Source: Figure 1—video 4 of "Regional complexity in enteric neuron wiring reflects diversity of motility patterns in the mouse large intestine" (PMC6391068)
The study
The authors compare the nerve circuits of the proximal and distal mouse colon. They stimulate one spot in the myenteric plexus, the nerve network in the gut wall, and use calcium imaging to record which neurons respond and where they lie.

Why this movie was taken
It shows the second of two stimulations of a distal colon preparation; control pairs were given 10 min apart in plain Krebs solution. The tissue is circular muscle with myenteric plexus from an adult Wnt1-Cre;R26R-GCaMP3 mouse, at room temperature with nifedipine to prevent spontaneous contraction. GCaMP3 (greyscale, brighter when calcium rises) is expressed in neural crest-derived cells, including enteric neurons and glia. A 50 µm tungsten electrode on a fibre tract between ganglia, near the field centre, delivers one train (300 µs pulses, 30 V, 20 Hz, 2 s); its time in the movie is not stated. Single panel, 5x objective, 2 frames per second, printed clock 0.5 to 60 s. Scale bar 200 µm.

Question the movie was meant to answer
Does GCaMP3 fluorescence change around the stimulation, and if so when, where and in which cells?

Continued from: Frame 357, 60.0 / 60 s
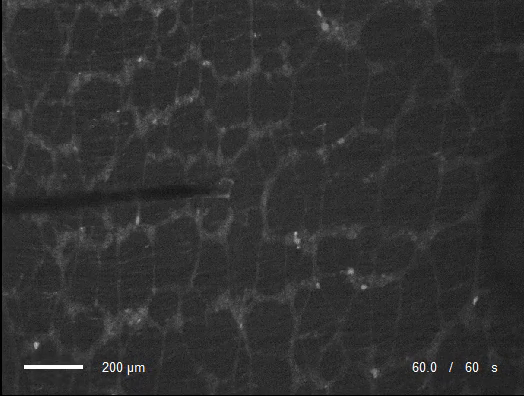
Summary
The myenteric plexus links ganglia of neurons and glia through axon strands, coordinating colonic contraction and relaxation. GCaMP3 stayed at baseline from 0.5 to 10 s. At 10.5 s the stimulus label appeared, and within one frame axons in strands and fine parallel fibres gained calcium on both sides of the electrode tip, along with about a dozen strongly responding cell bodies and several weaker ones. Nearly all lay on the shaft side, some over 600 µm away. Their speed, size of about 19 µm and dark nuclei indicate neurons, driven antidromically or through fast synapses. More became visible by 12 s, including two weak cells far beyond the tip. The label was gone by 13 s. Axons were fading by 12 s; cell bodies fell to half by 15–16 s, a quarter by 21.5 s, a tenth by 29.5 s and a few per cent by 37 s, as expected from calcium extrusion plus slow GCaMP3 decay. Between about 13 and 30 s, roughly twenty small sites gave separate delayed transients, best seen in a cell of the strand loop near the tip that peaked at 23 s. These are probably glia, possibly slowly excited neurons. From about 37 s the plexus was essentially quiet, apart from one or two small cells changing slowly. No spreading wave or muscle movement appeared, and steady bright cells beyond the tip were present throughout.

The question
Yes, in two phases. A fast rise starts at 10.5 s, is strong through 12 s and is nearly gone by 29.5–37 s; delayed single-cell rises follow from about 13 to 30 s. Comparing 0.5 and 12.0 s shows responding axons around the tip, and cell bodies mostly on the shaft side or level with the tip. At 16.0 s cell bodies outlast fibres; 23 s shows the delayed cells; 44.5 and 60.0 s show recovery. The movie answers when and where clearly, but which cells only partly. Fast responders are very probably neurons, but their subtypes, and whether they were driven directly or synaptically, remain unknown. The delayed cells have the timing and, where measured, mostly the smaller size expected of glia in other work (PMC3801083, PMC5816811), but no marker identifies them. The unmarked oral end leaves the direction of wiring unresolved.

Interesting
1. A delayed phase follows the neuronal one. No comparable transient occurs in the 8 s of baseline that could be tested, and about eight sites, including the loop cell near the tip, also respond late in the paired recording of the first train, most within about 5 s of the same delay. I am confident that the events are linked to the stimulus, and moderately that they are glial. A glial marker such as Sox10, and blockers of purinergic or slow synaptic signalling, would test this.

2. Fibres brighten beyond the tip, yet only two weak cells do. This need not be fixed wiring: in the first-train recording several cell bodies on that side responded, one of them strongly, and fewer cells responded overall to the second train, while the strongest responders kept similar amplitudes. Ganglia are also sparser there. If the fine fibres follow circular muscle, this axis is circumferential. Retrograde tracing from the strand, with the oral end marked, would show what wiring exists.

3. One cell across the shaft became distinct more than a second after onset. Summed synaptic input or slow antidromic loading could explain this. In the first-train recording the same cell responded within one frame, so the lag is not a fixed property; drive to it seems to have weakened between trains. Repeated trains, faster imaging and nicotinic block would show whether that drive is synaptic.

